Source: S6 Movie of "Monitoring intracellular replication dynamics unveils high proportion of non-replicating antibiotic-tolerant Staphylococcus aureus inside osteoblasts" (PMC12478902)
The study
The authors infect the human osteoblastic cell line MG-63 with S. aureus strains, film single host cells by automated spinning-disk confocal microscopy, and ask how the bacteria behave inside the cells, with or without antibiotics.

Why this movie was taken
It is one example from a comparison of reference strains and clinical isolates. The strain is BJI001, isolated from a patient with a bone and joint infection; no rifampicin or ciprofloxacin is mentioned for this movie. Host cells are labelled with CellTracker Red CMTPX (red). Bacteria make GFP constitutively (green; its area follows the amount of bacteria) and were stained before infection with the dye eFluor-450 (blue; halved at each bacterial division). Bacteria and cells were together for 2 h at a multiplicity of infection of 8; lysostaphin was then added and kept in the medium to kill bacteria outside the cells. This addition is time zero. Single panel, one image per hour, clock in hours post-infection (hpi) from 1 to 24. Scale bar 10 µm.

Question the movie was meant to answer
What happens over time to the bacteria inside a host cell, and to that host cell?

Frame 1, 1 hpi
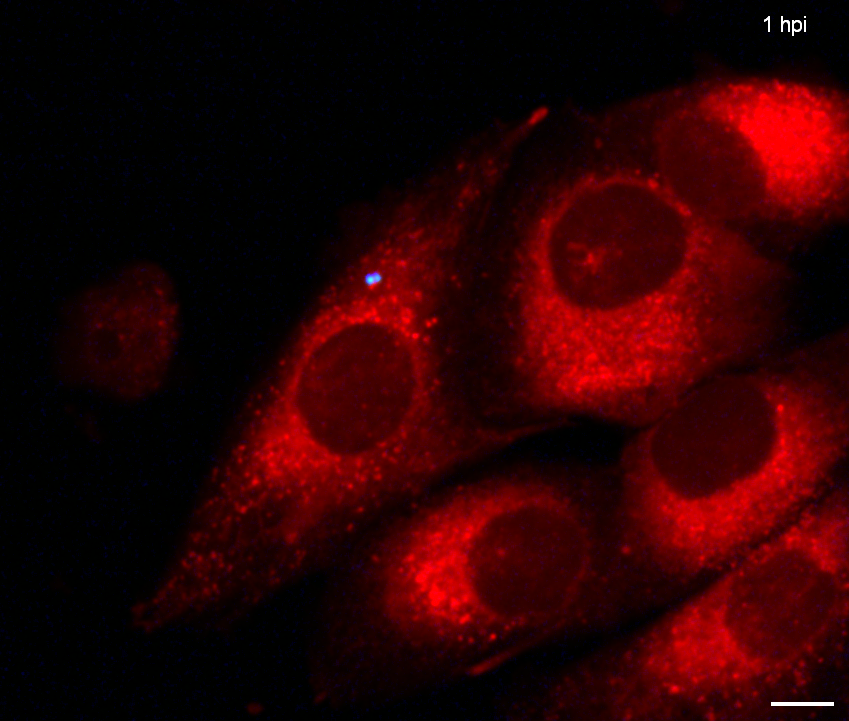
Osteoblasts are not professional phagocytes, but S. aureus can enter them: in other work, its fibronectin-binding proteins bridge to host α5β1 integrin and the cell engulfs the bacterium into a vacuole. That compartment normally matures toward an acidic, degradative phagolysosome, where the bacterium may be killed, persist, or multiply, sometimes after escaping to the cytosol. Lysostaphin cleaves the pentaglycine bridges of staphylococcal peptidoglycan but enters host cells poorly, so bacteria that survive here should be mostly sheltered ones. GFP reports how much bacterial material is present, while eFluor-450, which the bacteria cannot renew, is diluted by division. Together they can separate growth from persistence.

At 1 hpi the infection is minimal. One elongated MG-63 cell carries a tight pair of cocci, about 2 µm across, in the cytoplasm beside its nucleus; neighbouring cells show none in this view. The pair still holds strong eFluor-450 along with GFP, so it has probably divided little since staining. No marker shows whether a vacuole membrane surrounds it. The host looks unharmed so far: it is spread, with tapered extensions, a smooth oval nucleus and CellTracker retained in its cytoplasm and in perinuclear granules, which are probably endosomes or lysosomes.

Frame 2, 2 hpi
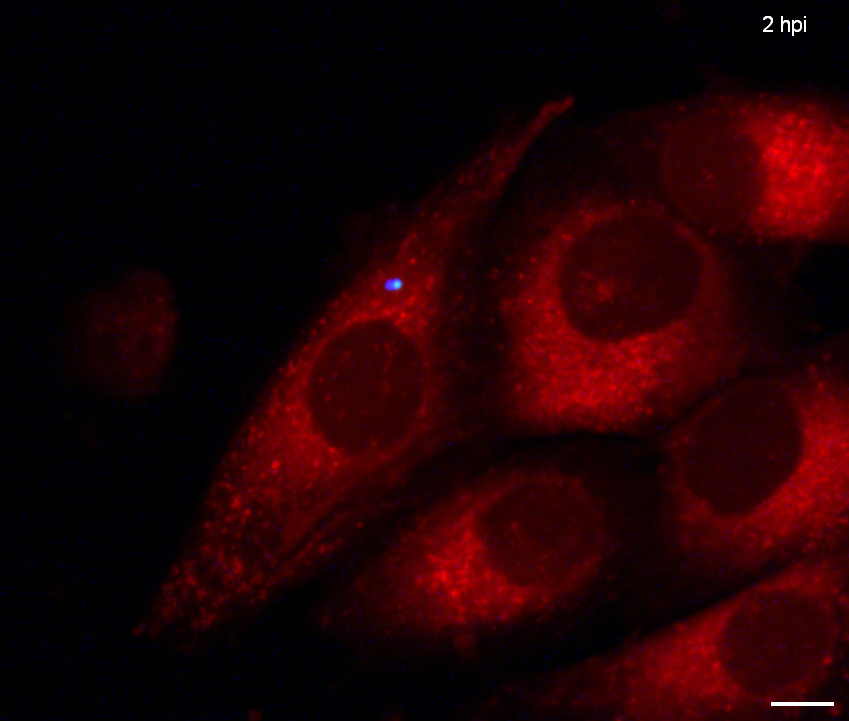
The bacteria have not multiplied during this hour. The infected osteoblast still holds a single compact pair, with strong eFluor-450 and no spread of GFP. S. aureus in rich medium could divide about twice in an hour, so these cocci are either lagging or being restrained by the host compartment.

The two cocci may no longer be in the same state: one keeps GFP with eFluor-450, while the other now shows mostly eFluor-450. Acidification of a maturing phagosome could dim GFP, and so could damage to that bacterium. However, a slight focus change or movement between channel exposures could produce the same mismatch, so I would not call it killing yet.

The pair has moved about 3 µm but remains beside the nucleus, probably carried by the host as it shifts and extends its leading tip, since S. aureus has no flagella. The host remains spread and intact. CellTracker has dimmed in uninfected neighbours too, so bleaching or dye loss is likelier than infection damage.

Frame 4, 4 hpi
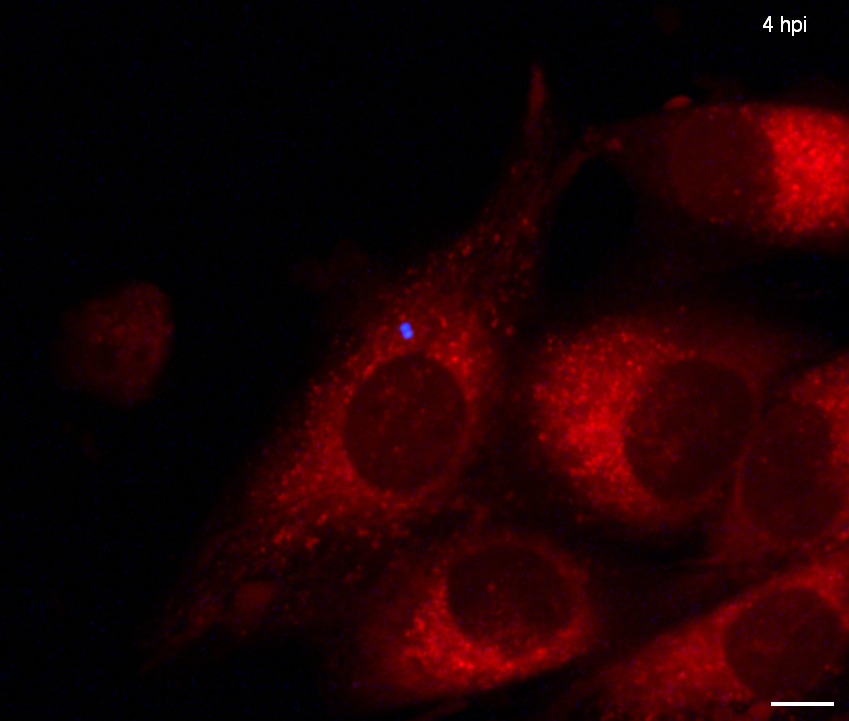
Both cocci are now held without growth with about half of their starting GFP signal, while the host stays active. Two cocci remain at 3 and 4 hpi with strong eFluor-450, so there is no sign of division diluting the dye. The GFP loss seen in one coccus at 2 hpi has reached the other by 3 hpi, and the pair then holds the same lowered level at 4 hpi, which makes a passing focus change or channel mismatch a weaker explanation. Acid in a maturing phagolysosome may be quenching GFP; oxidants can also do so, as reported for S. aureus inside neutrophils (PMC9900177), or the bacteria may be damaged and losing or degrading it. The dye marks the remaining bacterial material, so it cannot tell killed cocci from dormant ones.

The pair rotates and, mainly between 3 and 4 hpi, moves about 7 µm with the nucleus, keeping its perinuclear place as expected for cargo carried by the host cytoplasm. The osteoblast forks its leading end into two protrusions and retains CellTracker. Uninfected neighbours also reposition, so this motility need not be a response to infection.

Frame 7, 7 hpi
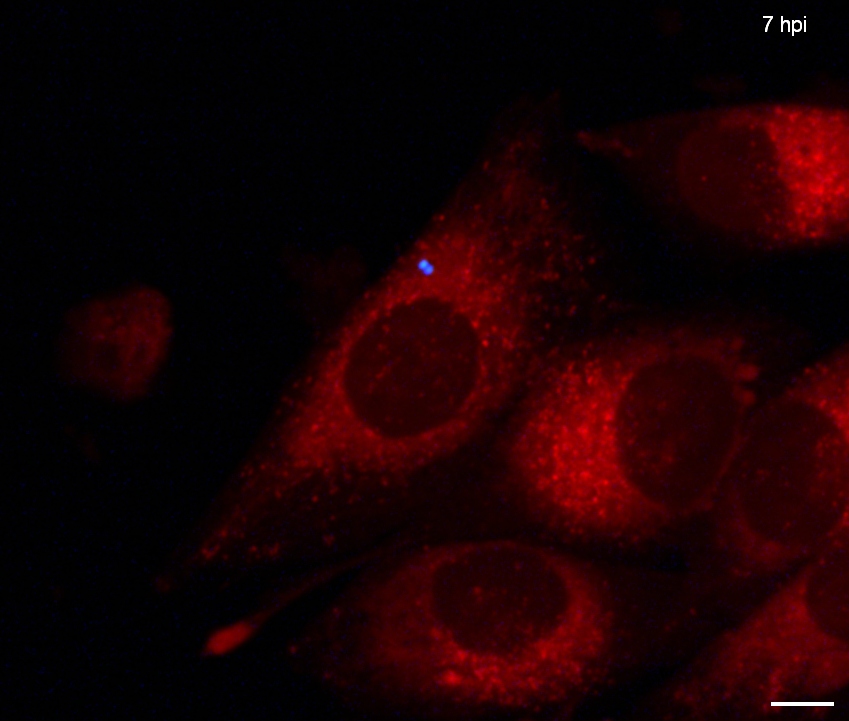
The two cocci are persisting without multiplying, and their GFP is beginning to return. By 7 hpi there are still only two, with strong eFluor-450 and no change in the pair's size, so they have probably not divided during the filmed period. The lowered GFP signal stays flat through 5 and 6 hpi, then rises by roughly 40% at 7 hpi, more in one coccus than in the other. A plateau followed by recovery suggests a reversible state: relief of acid or oxidant quenching, or fresh GFP synthesis, would each give it. A static body in the field is scarcely sharper at 7 hpi than before, so focus alone explains the rise poorly. Complete GFP degradation is less likely, but viability is not proved. At 6 hpi CellTracker signal briefly overlaps one coccus, perhaps a passing endolysosome, but overlap in depth would look the same.

The osteoblast remains motile and intact. It withdraws one branch of its forked front, then broadens the front again while its rear shortens. After 5 hpi the nucleus advances about 7 µm and the cocci about 10 µm the same way, so host movement carries most of their displacement and a smaller drift within the cytoplasm adds to it.

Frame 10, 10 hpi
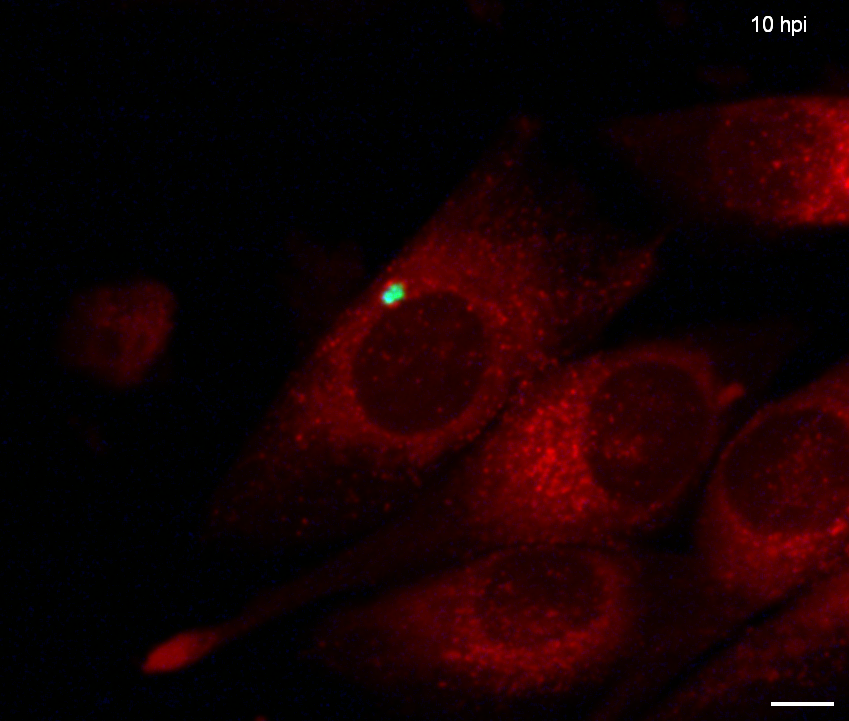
The surviving cocci appear to leave their lag and start multiplying, while host granules gather around them. GFP recovers first: it climbs in both cocci at 8 and 9 hpi to exceed its 1 hpi level, and they remain a pair through 9 hpi. By 10 hpi the pair has become a lobed cluster about 4 by 3 µm, with GFP roughly doubled again and eFluor-450 clearly weaker, strongest in one lobe. More GFP with less dye is what division predicts, whereas a focus change would not produce that combination. At least one coccus was therefore viable during the GFP-poor phase, which argues against killing of the whole pair. Relief of quenching, renewed GFP synthesis, or both could explain the recovery.

CellTracker-rich granules collect over the cocci at 9 hpi, and by 10 hpi they form a collar about 2 µm out around a core that excludes the dye. These are probably endolysosomes docking on a vacuole, which favours a vacuole over free cocci in the cytosol, though no membrane marker shows it. The cluster also shifts several micrometres relative to the nucleus and now lies close to its rim, perhaps through host vesicle transport. The osteoblast still tolerates it: it shortens its rear, extends a second front protrusion and keeps a smooth nucleus.

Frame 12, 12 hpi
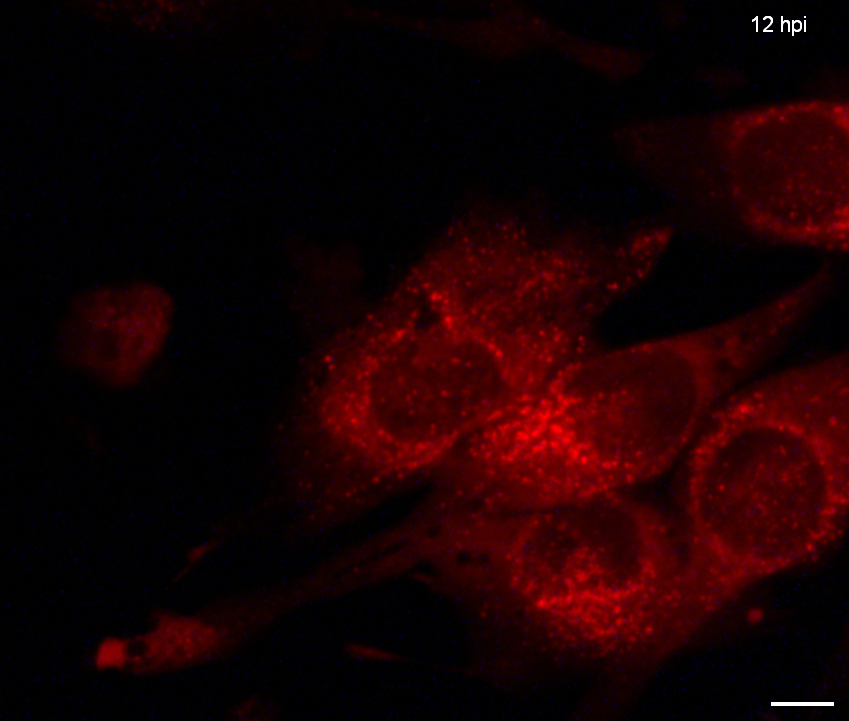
The bacteria multiply rapidly inside what is probably a swollen vacuole, then disappear from view. By 11 hpi, roughly a dozen or more GFP-positive cocci lie mostly around the margin of a dark, CellTracker-excluding space about 8 by 6 µm that presses against the nucleus. eFluor-450 is no longer visible, as repeated division predicts; the expansion would need about two divisions in an hour, near rich-medium speed. The smooth outline and spaced cocci strengthen the case for a vacuole over the cytosol.

At 12 hpi neither marker remains, here or anywhere else in the field, and only a small irregular void, about 3 by 2 µm, sits beside the nucleus amid CellTracker-rich granules. The bacteria may have been lysed or expelled. Lysostaphin reaching the vacuole by fluid uptake or a membrane breach is one possibility, host killing another. A static body keeps the same sharpness from 11 to 12 hpi, so a simple focal shift is an unlikely reason, though cocci could have moved out of plane with the host; clearance is likely but unproven.

The osteoblast keeps its nucleus, CellTracker and a narrower front protrusion, but draws in the sheet around it and much of its rear. Neighbours also change shape, so this is not clear evidence of injury.

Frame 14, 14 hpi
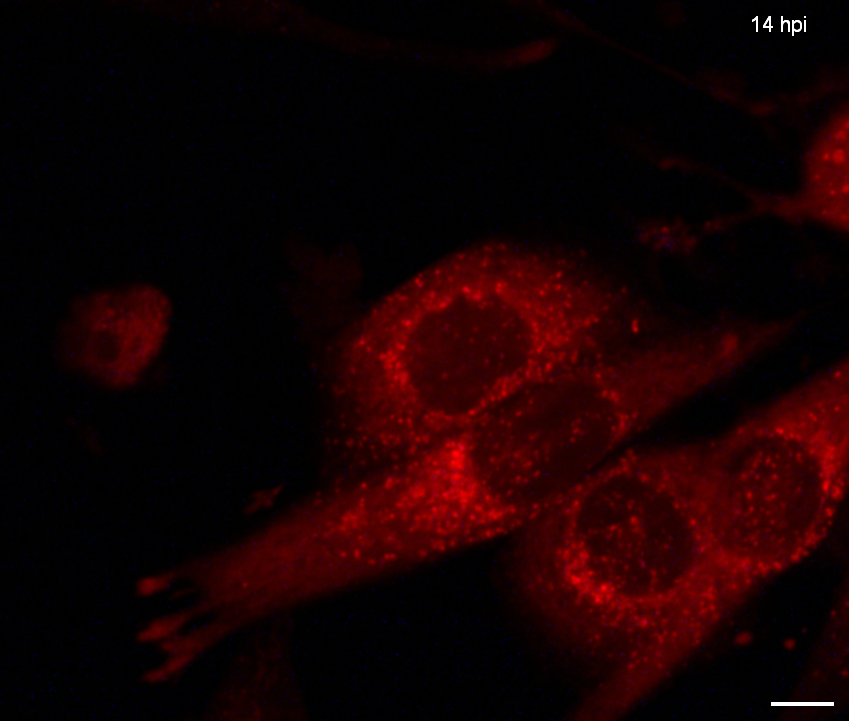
The infected osteoblast appears to have survived a bacterial burst that has not resumed: no GFP-positive cocci return beside its nucleus at 13 or 14 hpi, and the vacuole-like void has closed, with CellTracker-rich granules packed into its place at 13 hpi. That crowding is what digestion of vacuole contents by endolysosomes might look like, though granules also crowd because the cell contracts. An out-of-plane explanation weakens further, because a population still dividing at its 10-11 hpi rate would have become a large mass, hard to hide in one optical section. Lysis or expulsion is more likely, though a few GFP-poor or out-of-plane survivors remain possible. eFluor-450 cannot help, since division had already diluted it.

The host pulls in its front protrusion and contracts sharply by 13 hpi, then partly respreads by 14 hpi, keeping CellTracker and a ring of perinuclear granules, so its membrane has probably not ruptured. Its nuclear margin is now notched, perhaps by crowded organelles. The adjoining neighbour broadens its thin process into a wide, fingered protrusion, while another rounds up, leaving thin fibres, as in mitosis or detachment. Shape change alone is therefore still not evidence of infection damage.

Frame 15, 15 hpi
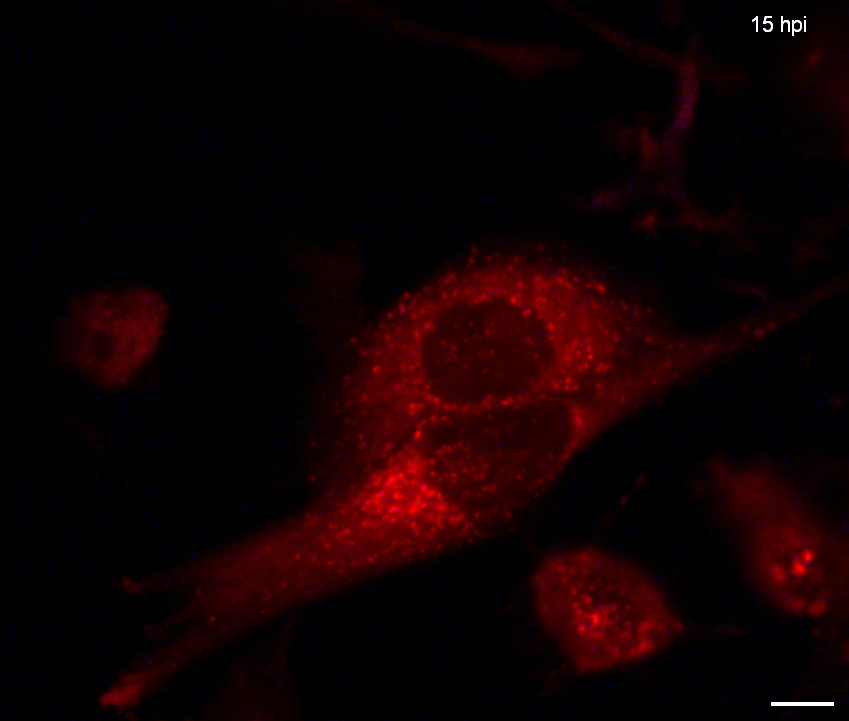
The infected osteoblast stays intact and free of visible bacteria: for a fourth consecutive frame no GFP-positive cocci appear beside its nucleus. That extends the case for lysis or expulsion, although a few dim or out-of-plane survivors are still possible. Its nuclear margin, which I described as notched at 14 hpi, is smooth again, so this was probably reversible indentation rather than lasting damage. CellTracker stays in its cytoplasm and granules.

The larger change is in cells with no visible bacteria. The two closely apposed neighbours pull apart and contract into compact bodies, leaving thin, beaded fibres between them and the infected cell's group. Loss of adhesion, stress or rounding before mitosis could explain this; no chromosomes or membrane-integrity marker can decide. The adjoining neighbour keeps migrating: its fingers merge toward one leading tip, and its nucleus follows by roughly 8 µm.

Faint eFluor-450-channel signal on a distant fibrous process has no coccal shape, so autofluorescence is likelier than bacteria.

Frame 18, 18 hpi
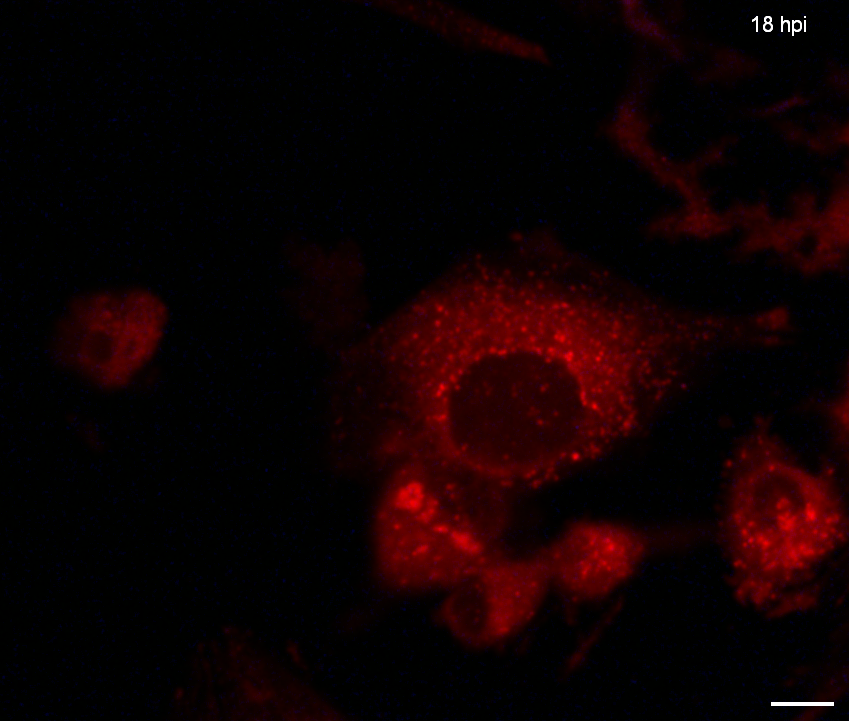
The formerly infected osteoblast survives with no sign of renewed bacterial growth: seven consecutive frames, from 12 to 18 hpi, show no GFP-positive cocci in it. That is ample time for fast-dividing survivors to rebuild a visible colony, so clearance or expulsion gains support, though a few dormant or out-of-plane cocci cannot be excluded. The cell keeps CellTracker, and its smooth nucleus advances roughly 10 µm toward the space its elongated neighbour vacates.

The neighbours rounded at 15 hpi become blurred bodies trailing fibres at 16-17 hpi while the host stays sharp, so they have probably lifted above the focal plane, as tall rounded cells do. By 18 hpi two small bodies lie in focus where the nearer one had been; they may be its daughters, or fragments. The elongated neighbour slides away along the host through 17 hpi. By 18 hpi its long body is gone and a compact one with coarse, clumped granules lies near the host, so it has probably rounded up within the hour, unless it left the field and was replaced. Division, stress detachment and death would each fit, and no bacteria are visible in any of these cells. The cell farther away shows a nucleus-like void again, so it at least is not in mid-mitosis now.

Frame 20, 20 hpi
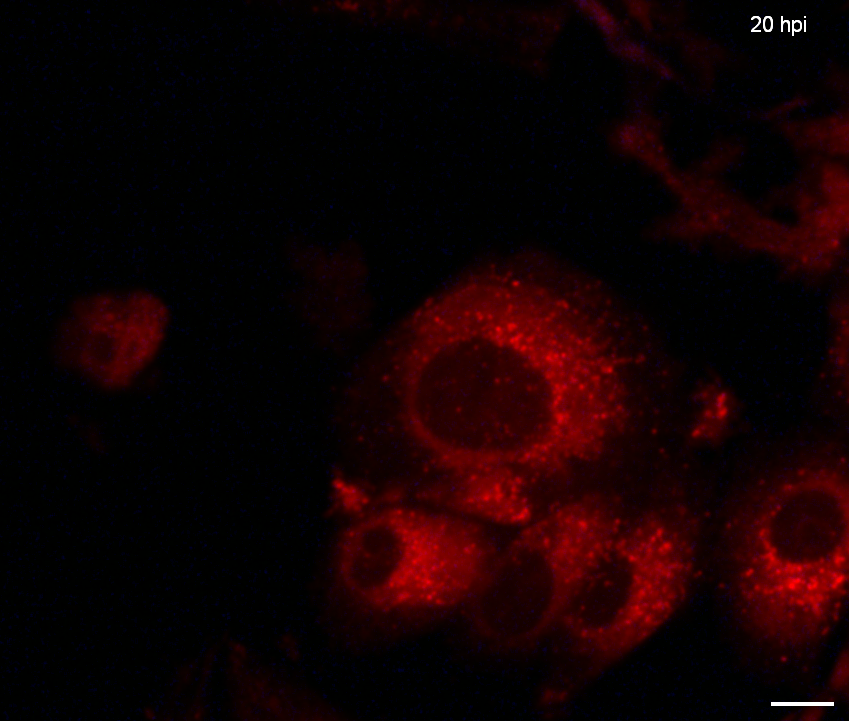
The rounded neighbours are respreading rather than dying. By 19 hpi the compact bodies beside the formerly infected osteoblast begin to flatten, and by 20 hpi at least three spread cells lie there, each with a dark, oval nucleus and granular CellTracker-positive cytoplasm, plus a granular wedge tucked under the host with no nucleus visible yet. The more distant rounded neighbour also spreads around a smooth nucleus. Respreading needs new adhesions and a working cytoskeleton, which shrunken corpses or fragments would lack. Only two neighbours had rounded up next to the host, and the new nuclei are smaller than theirs were, roughly 8-15 µm long against about 20 µm. More and smaller nuclei than before favour exit from mitosis over temporary detachment, but without a chromosome marker and with hourly images, individual identities remain uncertain.

The formerly infected cell stays intact: it withdraws its tapered extension, mainly after 19 hpi, takes a rounder outline and shifts its nucleus about 5 µm. No GFP-positive cocci have been visible since 12 hpi, further supporting loss of the growing population, though dormant or out-of-plane survivors remain possible.

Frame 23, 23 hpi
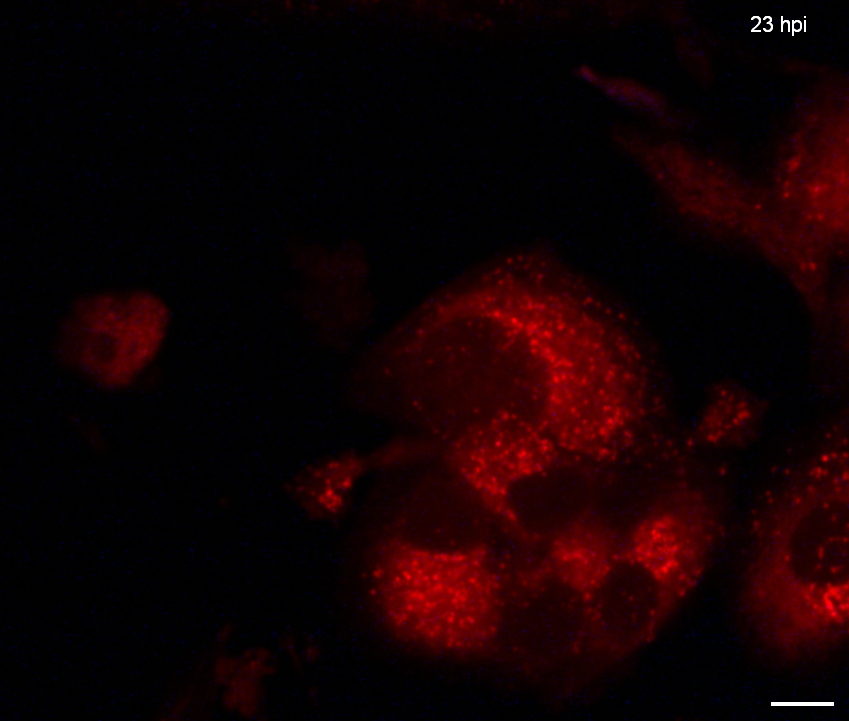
The bacterial burst still has not resumed: no GFP-positive cocci are visible in the formerly infected osteoblast or its neighbours, making twelve consecutive frames since 12 hpi. Fast regrowth is therefore unlikely here, though hidden dormant cocci cannot be excluded.

The host and its neighbours now pack into a tighter group. Their CellTracker-rich granules gather on one side of the nuclei, most clearly in a neighbour whose granules form a compact mass by 22 hpi. This probably reflects crowding and repositioning of endolysosomes. The granular wedge under the host gains a dark, nucleus-like area and a thin process ending in a granular tip, so it is probably a fourth cell. Four small cells where two neighbours had rounded up is the number two divisions would give, which strengthens mitosis as the reason for the rounding, although immigration from outside the field is not excluded. Further dark areas are probably nuclei, and nothing links them to bacterial vacuoles.

The host's nuclear rim blurs after 21 hpi, but with cells overlapping and focus changing, this is not evidence of damage. Retained CellTracker and continued remodelling support survival.

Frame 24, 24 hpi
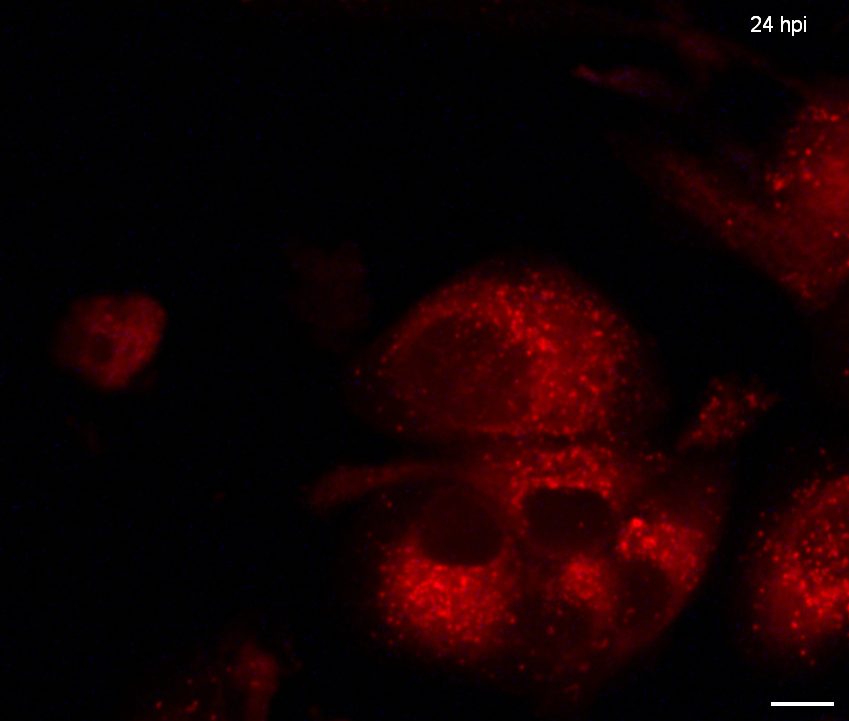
The osteoblast ends the movie alive, with no visible bacteria: 24 hpi is the thirteenth consecutive frame without GFP-positive cocci. Its nuclear rim, blurred since 21 hpi, is traceable again with granules along it, so the blur was probably focus or overlap rather than damage. CellTracker remains in its cytoplasm, and a narrow dark gap now separates it from the group below.

That group is still remodelling. The wedged cell gathers its granules as a cap over a sharply outlined nucleus, while its thin process loses its granular tip, probably by withdrawal or inward transport along microtubules. The adjacent nucleus also sharpens, though a small focus change may contribute.

Overall, two cocci persisted for about nine hours, multiplied briefly in a probable vacuole, then vanished without killing their host. Host killing, lysostaphin entry and expulsion remain unseparated, and GFP-poor or out-of-plane survivors are possible, so this shows loss of the growing population, not proven sterility.

